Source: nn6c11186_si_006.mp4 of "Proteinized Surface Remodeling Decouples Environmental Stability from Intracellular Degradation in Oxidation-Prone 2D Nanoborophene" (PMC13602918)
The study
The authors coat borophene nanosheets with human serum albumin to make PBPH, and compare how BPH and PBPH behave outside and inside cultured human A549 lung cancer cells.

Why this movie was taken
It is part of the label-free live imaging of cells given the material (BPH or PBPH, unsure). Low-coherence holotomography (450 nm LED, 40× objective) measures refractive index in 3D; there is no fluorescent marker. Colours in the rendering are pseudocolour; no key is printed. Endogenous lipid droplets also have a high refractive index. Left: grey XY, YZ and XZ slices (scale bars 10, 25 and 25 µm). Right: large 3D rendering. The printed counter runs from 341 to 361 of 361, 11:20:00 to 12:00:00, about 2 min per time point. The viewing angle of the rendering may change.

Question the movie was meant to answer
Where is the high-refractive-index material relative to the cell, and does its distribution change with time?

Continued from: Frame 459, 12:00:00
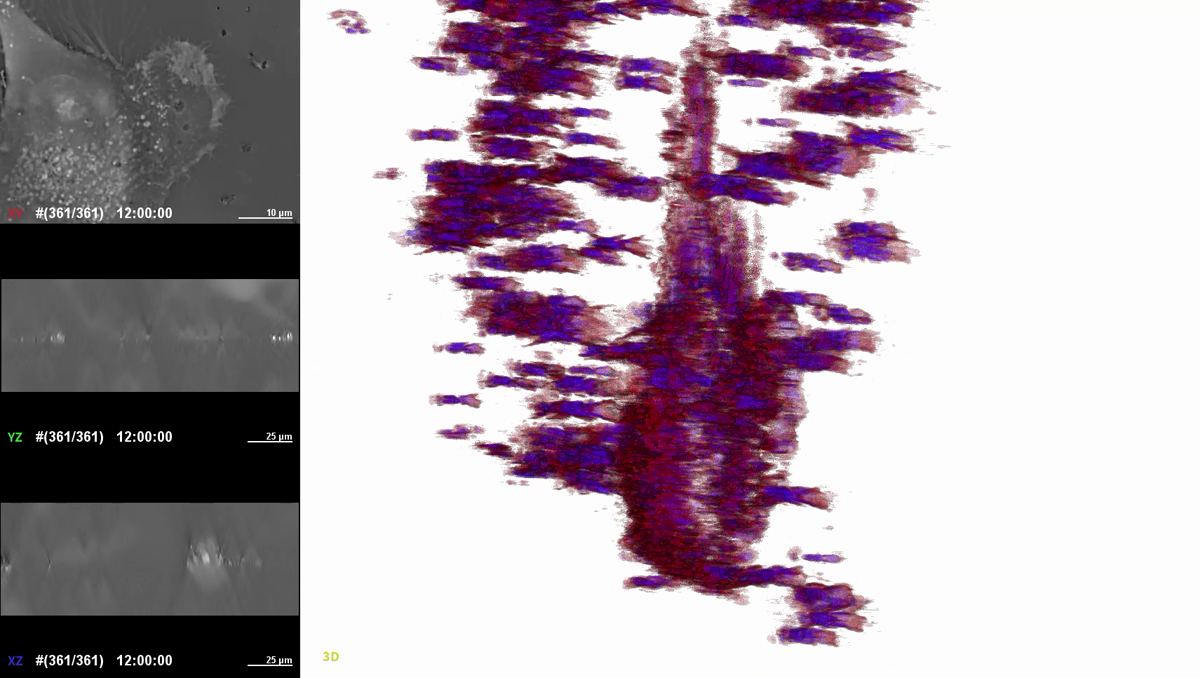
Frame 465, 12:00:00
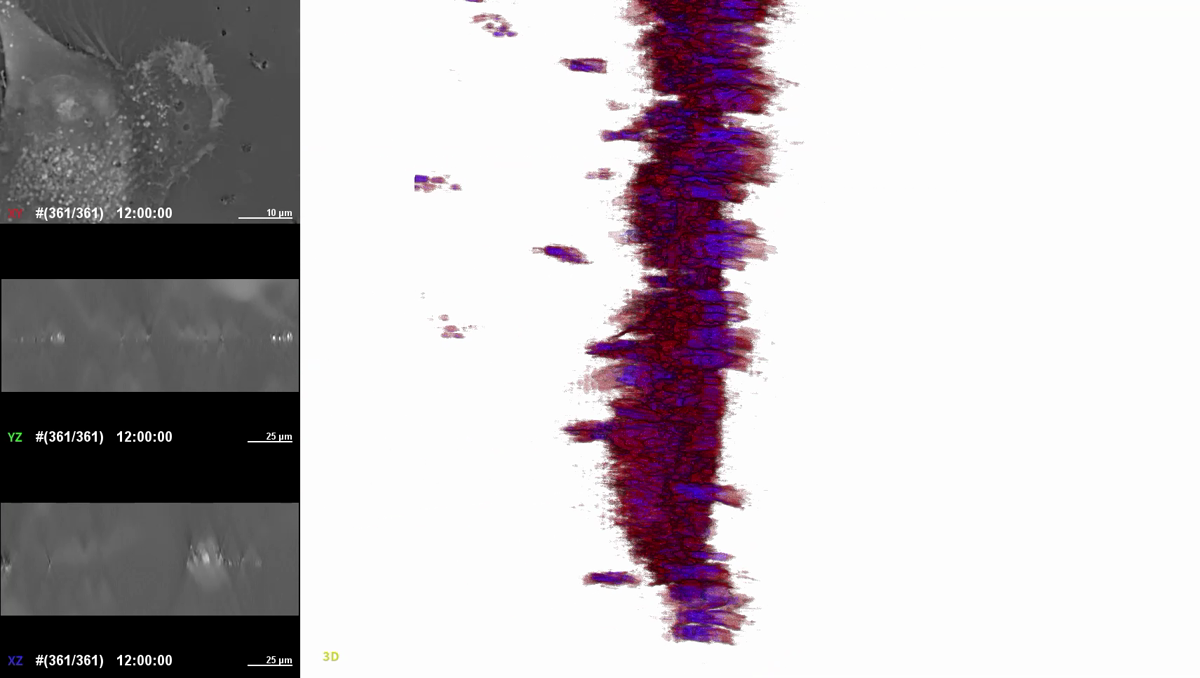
The cell and the borophene-like material still do not change, because the clock and slices are frozen. The turn to nearly edge-on, however, separates two populations by depth. Most aggregates collapse with the cell and its arm into one thin slab, which strengthens the earlier inference that they have settled at the level where the cell adheres.

A few small bodies instead stand clear of that slab, one emerging from behind the others as the layer narrows. They lie on the side toward which the cell body seems to bulge, so they are probably suspended in the medium above. That would fit the transient particles seen passing the arm and concave flank, although none can be matched to them, and free debris or reconstruction artefact remains possible.

The cell body and the aggregates now overlap completely, so this view cannot distinguish engulfed from surface-bound material, and uptake remains unproven.

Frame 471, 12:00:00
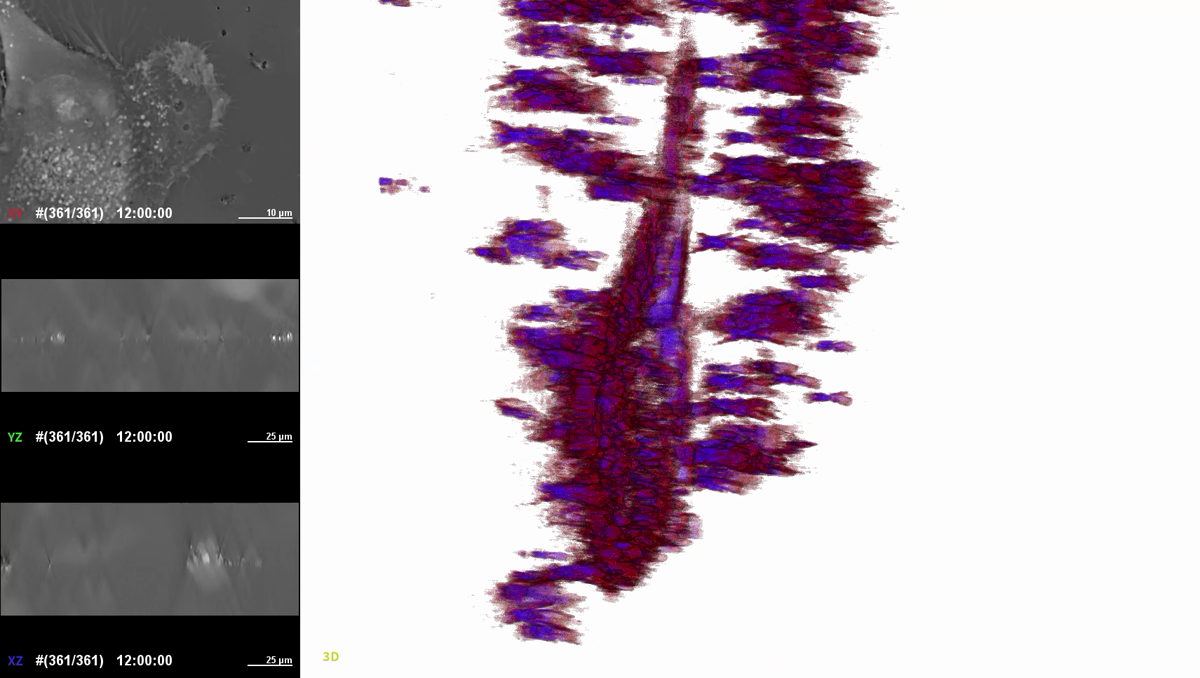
The cell and the borophene-like material do not change, because clock and slices stay frozen while the view passes through exactly edge-on and opens out again, probably toward the opposite face. At its thinnest, the cell body bulges to one side while its other face lies almost flush with the aggregates. That is the profile expected of an adherent cell that is flat against its substrate and domed over its organelle-rich centre, and it supports the idea that most aggregates have settled at the adhesion level.

As the turn continues, clear gaps reopen between the arm and many flanking aggregates, so their edge-on overlap was alignment, not binding. Small bodies remain on the domed side, as expected for material above the cell, but two fainter groups vanish with no time passing. Those may be artefacts or clipped from view, which weakens the earlier case for counting them as suspended particles. Signals over the cell body still overlap its granular cytoplasm, leaving uptake unproven.

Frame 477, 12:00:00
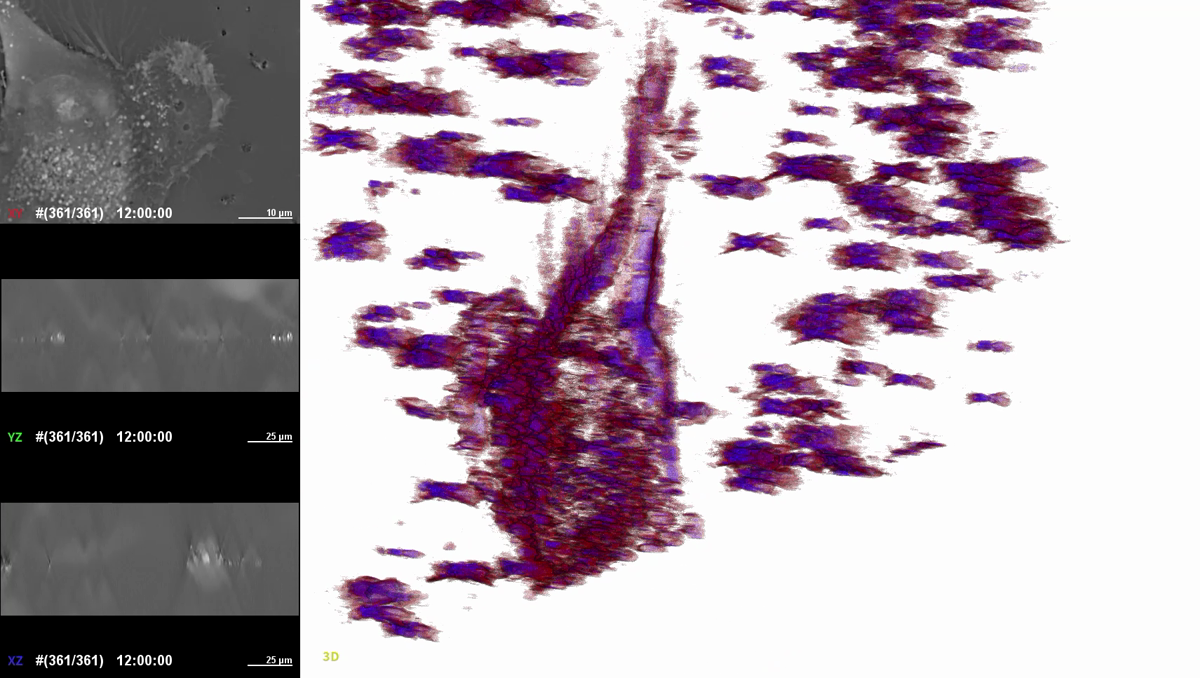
The cell and the borophene-like material do not change, because the clock and slices are still frozen, but the widening view separates the cell's two flanks. A dense ridge runs from the arm into the body along what is probably the concave flank, with faint fibres and the lamella beyond it. That fits the contractile actin edge proposed earlier, although a thickened fold would look similar. The opposite flank has a smooth, nearly straight margin, and a paler, probably thinner strip of cytoplasm lies between them near the arm's base.

Clear ground reopens between the straight margin and most aggregates, so they lie outside the cell and are not bound to it. One small body still touches that margin, making it a better candidate for surface contact, but not for uptake. Another small body that stood off the slab shifts much less than its neighbours as the view turns, which supports a different depth and probably suspension. Over the cell body, granular organelles still mask any internalised material.

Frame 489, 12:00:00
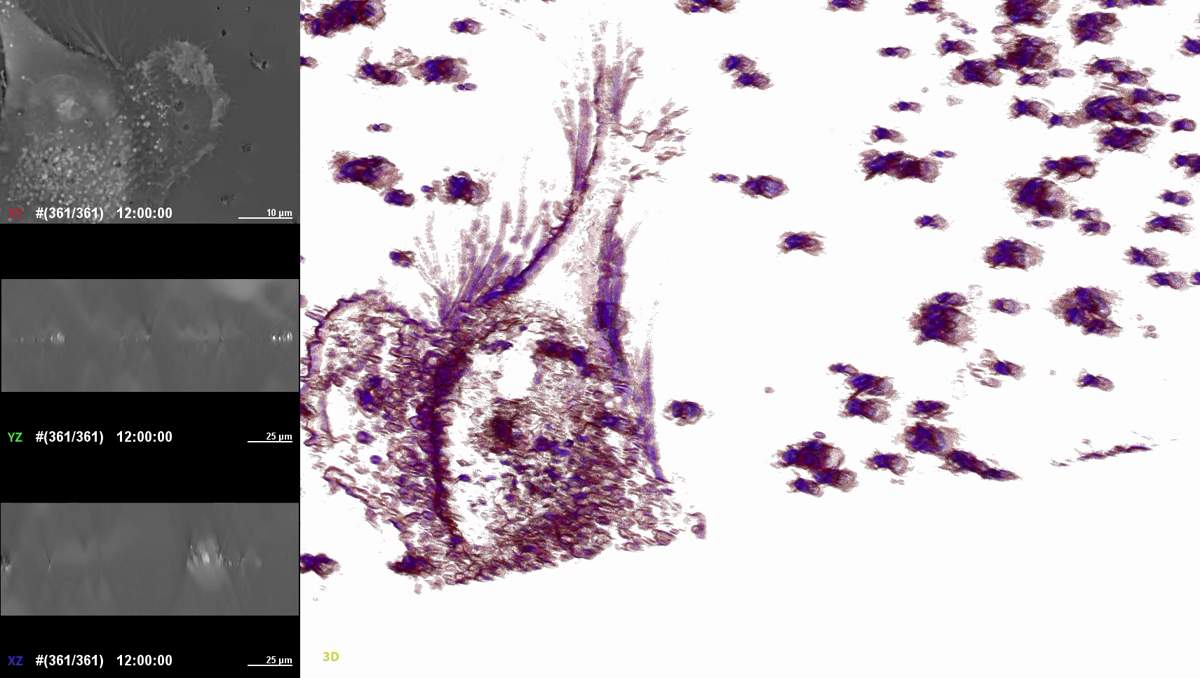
The cell and the borophene-like material still do not change, because the clock and slices remain frozen, but the view now opens onto most of the cell's face. The arm and lamella appear in mirror order compared with the XY slice, which supports viewing from the opposite face, probably the substrate side.

The small body that seemed to touch the straight margin now stands clear of it, so my surface-contact candidate was only alignment. Aggregates shorten into compact, separated clumps as their axial blur turns away from view.

The dense ridge continues past the concave flank into the body, between the lobed lamella and a pale oval that is probably the nucleus. It may mark a fold or the step where thin lamella meets thick cell body, rather than a contractile edge alone. Dense patches within the oval could be nucleoli, overlapping organelles or borophene, and those beneath the lamella's outline could be vesicles, so uptake remains unproven.

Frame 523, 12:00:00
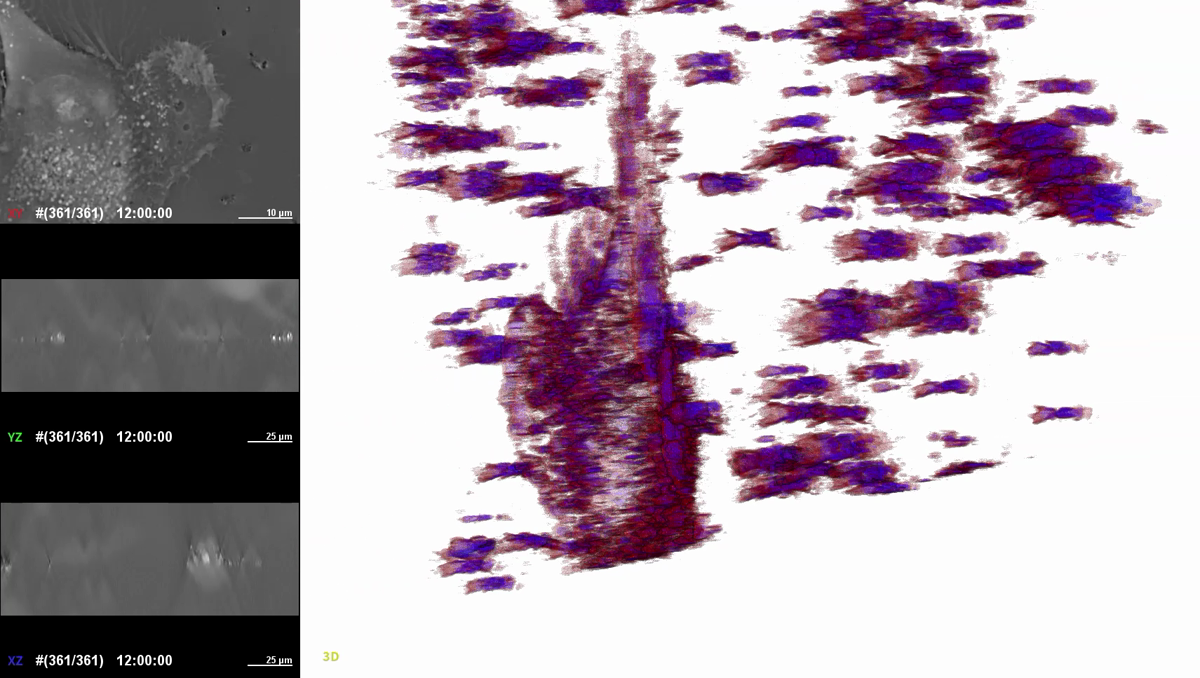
The cell and the borophene-like material do not change, because the clock and slices stay frozen, but the view passes through face-on and tilts the other way, which corrects my reading of the dense ridge. The ridge dissolves into ordinary granular cytoplasm when face-on, and a similar dense band then builds along the opposite side of the cell body. It is therefore probably the body's thick, sloping side seen obliquely, not a fold or contractile cable.

Face-on, the cell's concave-flank fibres separate into many fine, individual processes. Similar fibres run along the straighter margin, so that flank is less smooth than I described; they could be retraction fibres or filopodia.

Several compact bodies lie within the cell's outline, around the probable nucleus and beneath the lamella, and some resemble the aggregates outside. They are good candidates for cell-associated borophene, but lipid droplets or nucleoli could explain some, and uptake remains unproven. The later crowding against the flanks is foreshortening again.

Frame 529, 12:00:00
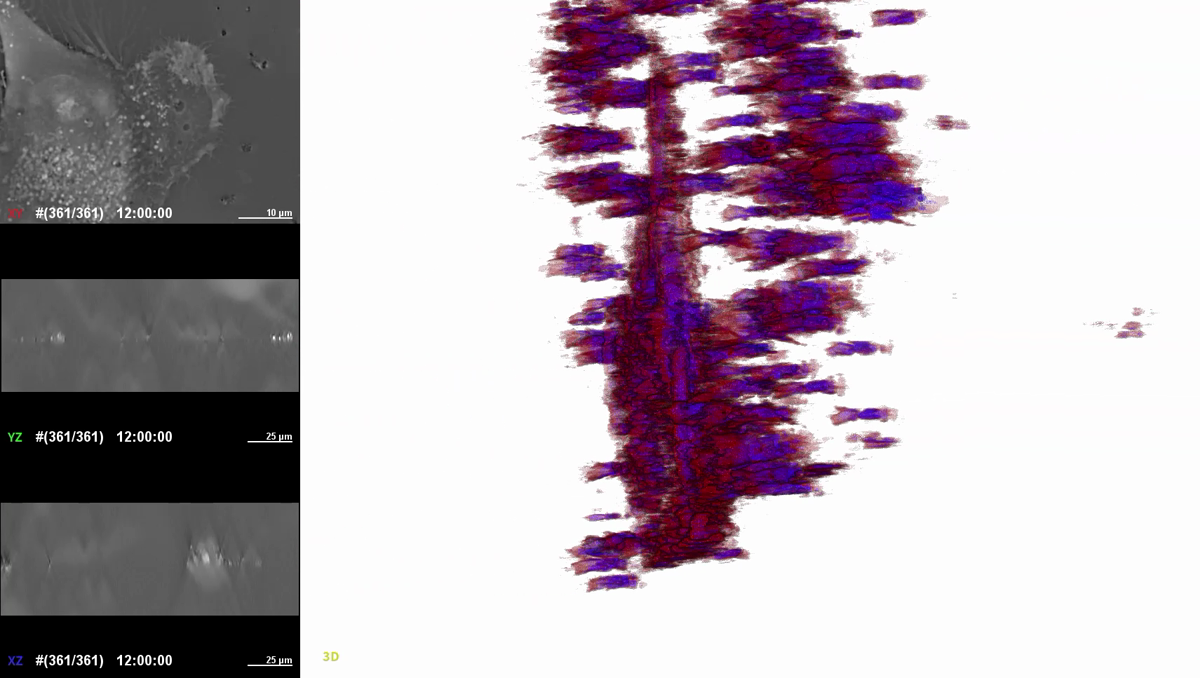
The cell and the borophene-like material do not change, because the clock and all three slices stay frozen while the view swings back toward edge-on. The lamella folds into line with the cell body, and the pale strip between the cell's two sides closes. Aggregates beyond the straighter margin come to overlap that margin, although clear ground separated most of them at the start, so this is foreshortening and not binding.

The useful addition is a faint, sparse group of bodies that enters from beyond the field and stays well apart from the cell and main aggregate layer. Its reappearance with no time passing favours clipping over a rendering flicker for at least some of the faint groups that vanished earlier. It could be borophene or debris suspended off the adhesion level, or simply lying farther out on the substrate; this oblique view cannot yet separate the two. Its distance makes it irrelevant to uptake by this cell, which remains unproven.

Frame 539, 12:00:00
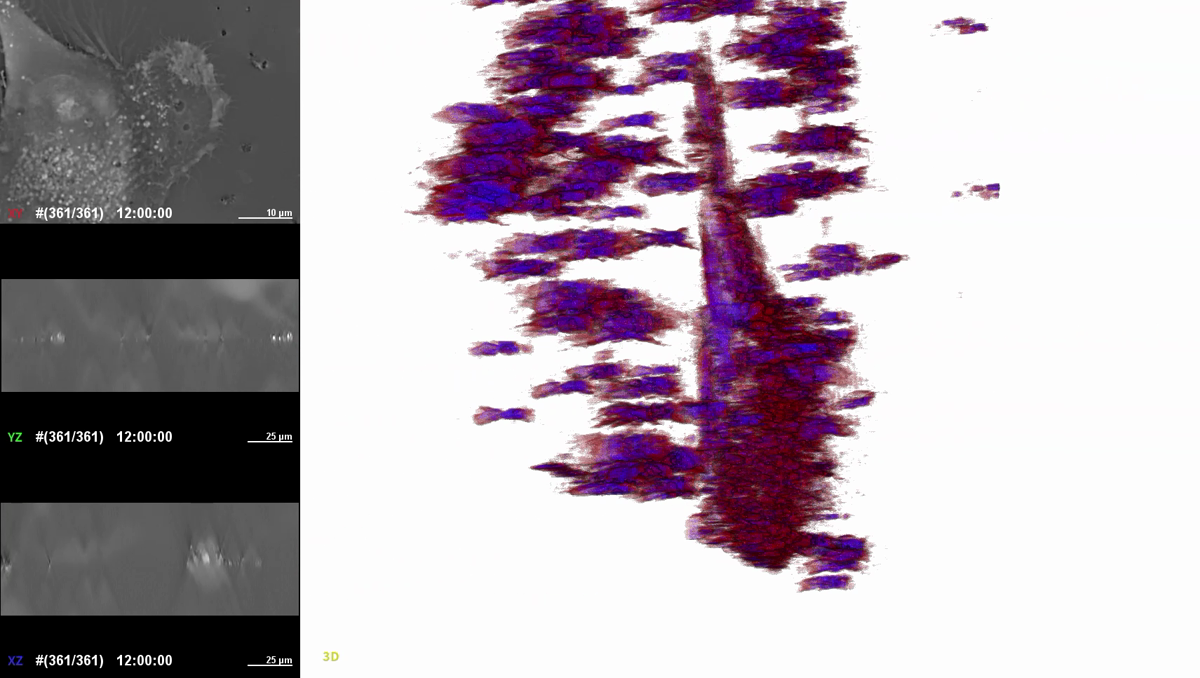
The cell and the borophene-like material do not change, because the clock and slices stay frozen while the view passes through exactly edge-on and opens toward the opposite face. Seen edge-on, the cell body again bulges to one side of the thin aggregate layer. This repeats the flat-bottomed, domed profile of an adherent cell and the inference that most aggregates have settled at its adhesion level.

The faint, distant group stays well clear of that layer, on the domed side, so it is truly offset in depth and not simply farther out on the substrate. It then vanishes as a neighbouring group shows a sharply cut edge, which favours clipping at the volume boundary, although reconstruction artefact remains possible. An elongated body, clearly separate edge-on, later lines up with flank aggregates without any real approach. Gaps reopen beside much of the straighter margin, confirming that its contacts there were alignment; uptake remains unproven.

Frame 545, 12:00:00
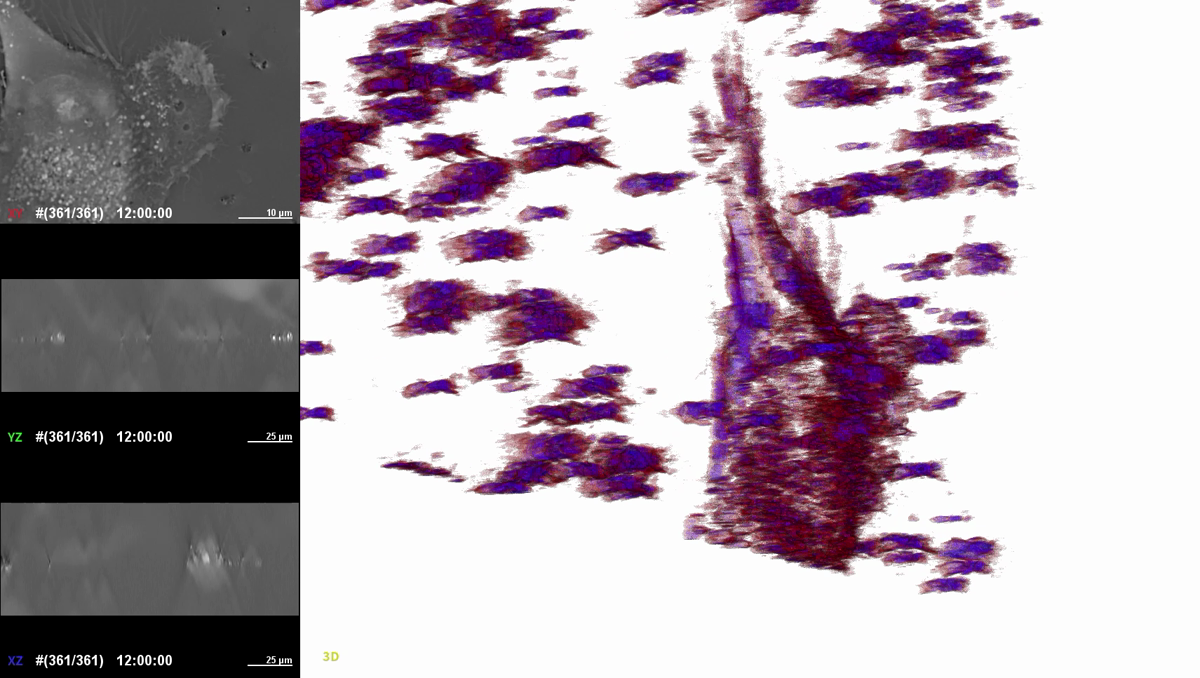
The cell and the borophene-like material do not change, because the clock and slices stay frozen while the view keeps opening from edge-on. Clear ground widens between the cell's straighter margin and most aggregates, and a broad clump there splits into two. Its apparent unity was therefore overlap, not aggregation.

One small body still meets the straighter margin beside the cell body. It is probably the candidate that stood clear when the view last opened further, so I would not call this binding. A cluster of short streaks separates from the arm instead. It could be fine processes seen obliquely or small particles beside the arm.

The concave flank again separates from the straighter margin, with its faint fibres beyond it. The small offset body with the cut edge disappears, as clipping would predict. Granular cytoplasm still masks any internalised material, so uptake remains unproven.

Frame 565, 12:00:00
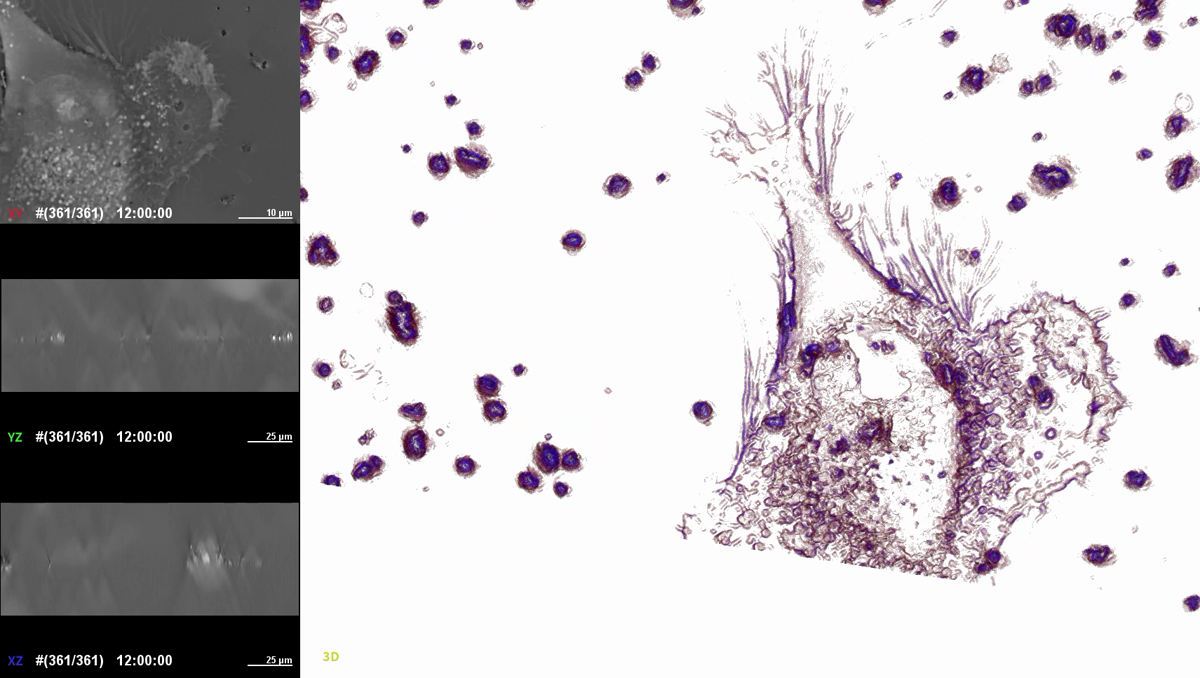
The cell and the borophene-like material do not change, because the clock and slices stay frozen while the view opens to face-on, in the same arrangement as the XY slice. The short streaks beside the arm resolve into fine, branching processes at its tuft, so they are part of the cell and not small particles. The body last seen meeting the straighter margin again stands on clear ground, confirming alignment rather than binding.

Other bodies keep their place on the cell as the angle changes. An elongated dense thickening stays on the straighter margin, and a close pair stays within the lamella, so both probably lie near the cell's own level. The thickening could be adherent borophene or a thick stretch of edge; the pair could be borophene held on, under or inside the thin lamella. A ring-shaped profile partly surrounds one member of the pair, where the XY slice shows a dark, rimmed profile about 2 µm wide, probably the macropinosome followed earlier. Another ring nearby holds no dense body. Partial overlap in projection cannot show that the first ring encloses the body, so uptake remains unproven.

